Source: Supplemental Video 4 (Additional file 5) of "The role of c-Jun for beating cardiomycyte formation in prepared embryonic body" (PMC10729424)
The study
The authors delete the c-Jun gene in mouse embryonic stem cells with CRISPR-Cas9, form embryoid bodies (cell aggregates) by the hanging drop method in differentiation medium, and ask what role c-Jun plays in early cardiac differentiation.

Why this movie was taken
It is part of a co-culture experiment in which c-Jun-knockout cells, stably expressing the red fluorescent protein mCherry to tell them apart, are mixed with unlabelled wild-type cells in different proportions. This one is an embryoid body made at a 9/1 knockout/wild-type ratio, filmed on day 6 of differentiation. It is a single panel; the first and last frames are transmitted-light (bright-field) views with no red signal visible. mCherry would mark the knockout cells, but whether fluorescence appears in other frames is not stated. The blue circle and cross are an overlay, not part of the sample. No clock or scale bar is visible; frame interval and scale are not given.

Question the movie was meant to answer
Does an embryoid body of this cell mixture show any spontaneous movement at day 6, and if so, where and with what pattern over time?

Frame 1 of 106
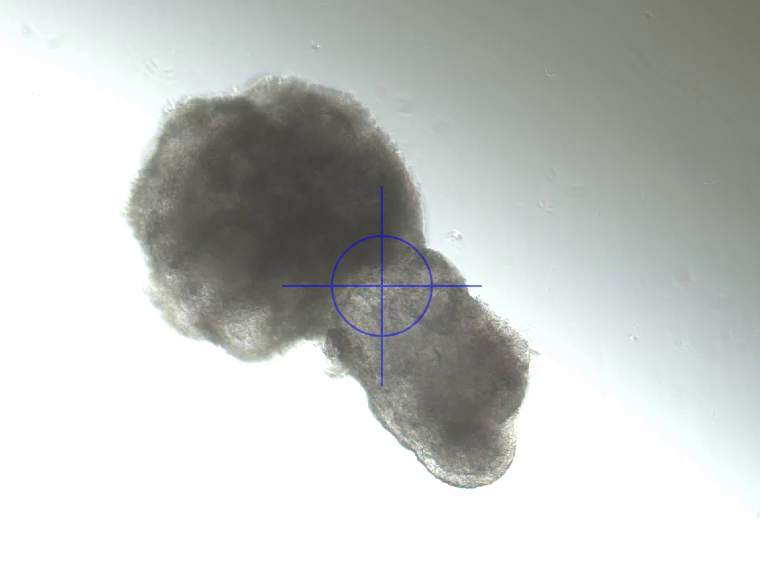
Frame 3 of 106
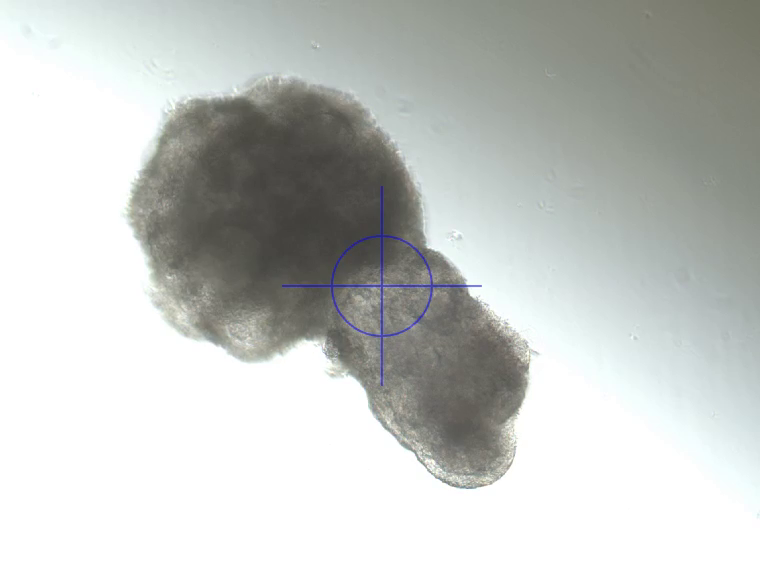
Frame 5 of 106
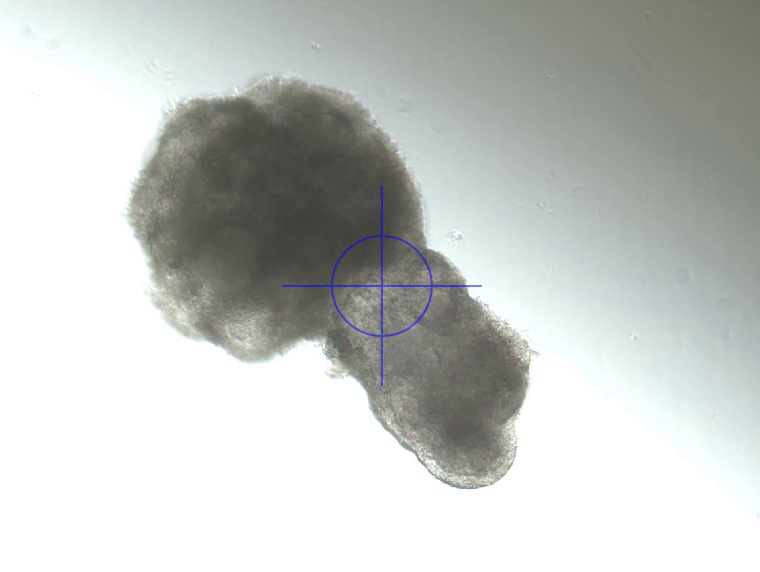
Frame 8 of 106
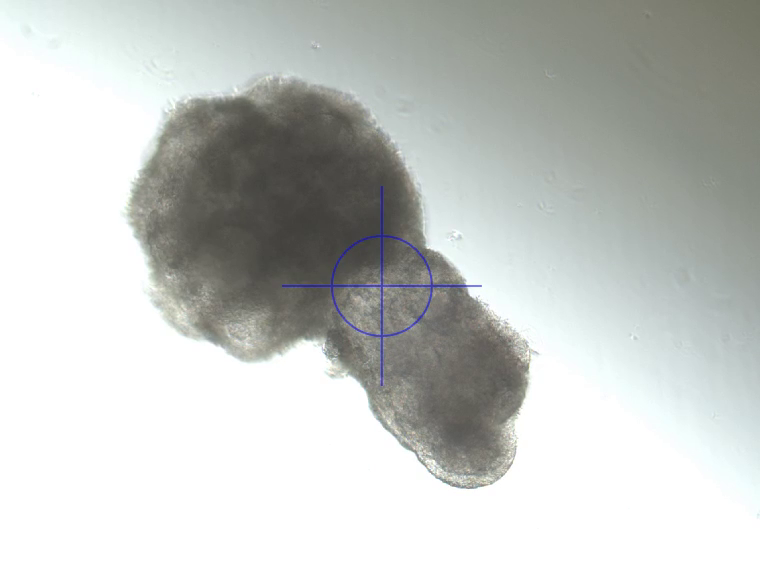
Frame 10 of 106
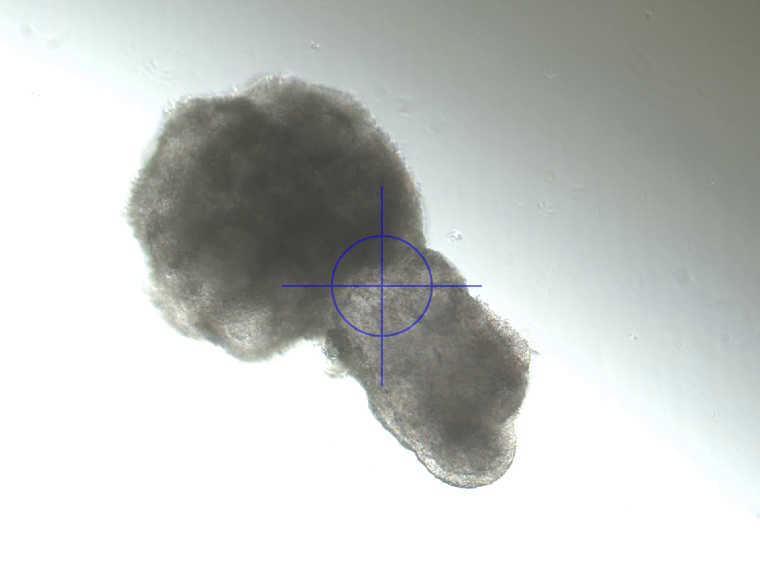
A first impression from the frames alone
A day-6, mostly c-Jun-knockout aggregate beats with an almost invariant interval. The kymograph shows eleven evenly spaced shifts of the rim, about 9.5 frames apart, with no visible skipped beat, slowing or loss of amplitude, while nearby debris keeps its place. Such steadiness would fit one dominant pacemaker group entraining coupled cardiomyocytes (inference). Immature embryoid bodies can have several competing foci with a less even rhythm (established knowledge). If confirmed, loss of c-Jun in most cells does not prevent a stable rhythm, although the genotype of the beating cells is not visible.

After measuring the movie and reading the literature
Mostly c-Jun-knockout aggregate beats steadily for eleven beats
One six-day-old clump of mouse stem cells, made from nine c-Jun-deficient cells per normal cell, twitches eleven times with intervals that vary by about one percent, its lobe changing shape while the round body is rocked along almost rigidly; such steady beating is ordinary for young heart-muscle tissue.

What cannot be tested comes first: the recordings contain no calcium or voltage signal, no genotype of single cells and no beating wild-type body. Pacemaker, coupling and any influence of c-Jun on rhythm are therefore inference.

What is seen: this single aggregate beats 11 times in 106 frames, with a period of 9.49 frames. Two timing methods on the same pixels give an interval variation of 1.0-1.5%; crude peak picking gives 2.6-9.4%, dominated by one-frame sampling. The better method understates jitter, so I tested it on simulated waves and on the real frames warped in time. True jitter of 5% would have read at least 1.8%, and a five-frame pause stands out. True variation is thus about 2% or less. Amplitude is stable. Debris drifts but hardly follows the beat, and no frame repeats.

The new test explains the pattern of motion. The round body moves as a rigid object: translation plus rotation explains 82.3% of its beat signal, and adding deformation only 82.5%. Rigid rocking also predicts the odd lead of the body's lower and left edges over the lobe tip, about 1.5 frames. No wave through the body is needed. The lobe deforms (about 1% mid-lobe strain), but the neck shortens while mid-lobe lengthens, so the contracting segment is not settled, and simple models leave a quarter of the lobe's motion unexplained.

Other movies narrow the claim. Beating occurs in 3 of 3 other knockout-containing movies and not in the 1 wild-type movie. Steadiness at the method's limit recurs in 1 of 3: the pure mCherry knockout (1.6%). The knockout body (2.7-3.7%) and the 7/3 mixture (4.5-5.1%, five beats) go against it. Near-invariance is not a property of c-Jun loss.

The favoured account is contractile tissue in the lobe or neck, under one dominant rhythm, rocking a passive body. One pacemaker site is likely but unproven. Fig 4C shows a red lobe in the 9/1 body, favouring knockout cells there without identifying them.

The paper already reports rhythmic beating and percent beating; Fig 3 has no beating data, and supplementary figure images could not be opened. Video interval statistics and stable mouse embryoid bodies are known. What remains new is a number for one aggregate: real, but ordinary.

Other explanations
(1) Stage, camera or codec periodicity, about 1%. Against: background and debris 0.00-0.08 px at the beat period versus 0.57 px at the tip, no beat peak in the wild-type movie by the same measure (0.06 versus 0.66-0.93). That measure is sensitive: it finds the small-lobed 7/3 beat at similar overall motion (0.21 versus 0.18 px). Caveat: the wild-type movie has drift and non-periodic jitter after about frame 75. (2) Two or more locked sites, about 20%. For: opposite-phase strain in neck and mid-lobe, neck 1.2 frames after tip (axis poorly defined, 58% of variance). Against: body leads of 1.5 frames are explained by rigid rocking. Not separable without calcium imaging. (3) Wild-type cells set the rhythm, about 5%. Against: 0/10 EBs do not beat at day 6, about 70% of 10/0 EBs do (Fig 4D); the 9/1 lobe is red in Fig 4C, although that RFP view is in a different pose and resolves no cells. (4) c-Jun loss makes rhythm unusually steady, under 3%. Against: 2 of 4 knockout-containing EBs are clearly less steady; no beating wild-type movie.

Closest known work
Nearest: PMC10729424 (opened, source): same EBs, rhythmic bulge beating and beating percentages; differs only in giving no interval statistics. PMC8178324 (opened, passages): interval CV from video of synchronised mouse primary and human ES cardiomyocyte clusters; same measure, not c-Jun mutant and not EBs; clusters were not always steadier than single cells. PMC8721037 (opened, passages): mouse ES EBs, day 9-14, selected for stable beating over 5 min; shows steady EBs exist, later stage, selected. PMC10442936 (opened, passages): c-JUN knockout raises human cardiomyocyte yield; no rhythm data in passages read. PMC11760979 (opened, passages): c-JUN limits human mesoderm. PMC7552607 (opened, passages): entrainment of chick heart fragments. PMC10261723 (opened, passages): EB beat rate with pacemaker factors. Left as new: the interval CV of one 9/1 EB and the rigid rocking of its body.

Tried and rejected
Peak picking (2.6-9.4% CV), replaced after calibration. Template matching on the second component of 10/0 gave 7.1% against 1.6% on the first: that component is noisy with misplaced beats; reported because it disagrees. First calibration run returned nothing, rerun as a check. Travelling wave from the body: rejected, its lags equal rigid rocking. Trend with knockout fraction: 7/3 4.5%, 9/1 1.0%, 10/0 1.6%, but unmixed knockout EB 2.7-3.7%, one EB each, unknown frame intervals: no trend. Skipped beats or amplitude loss: none, and a 5-frame pause would have been seen.

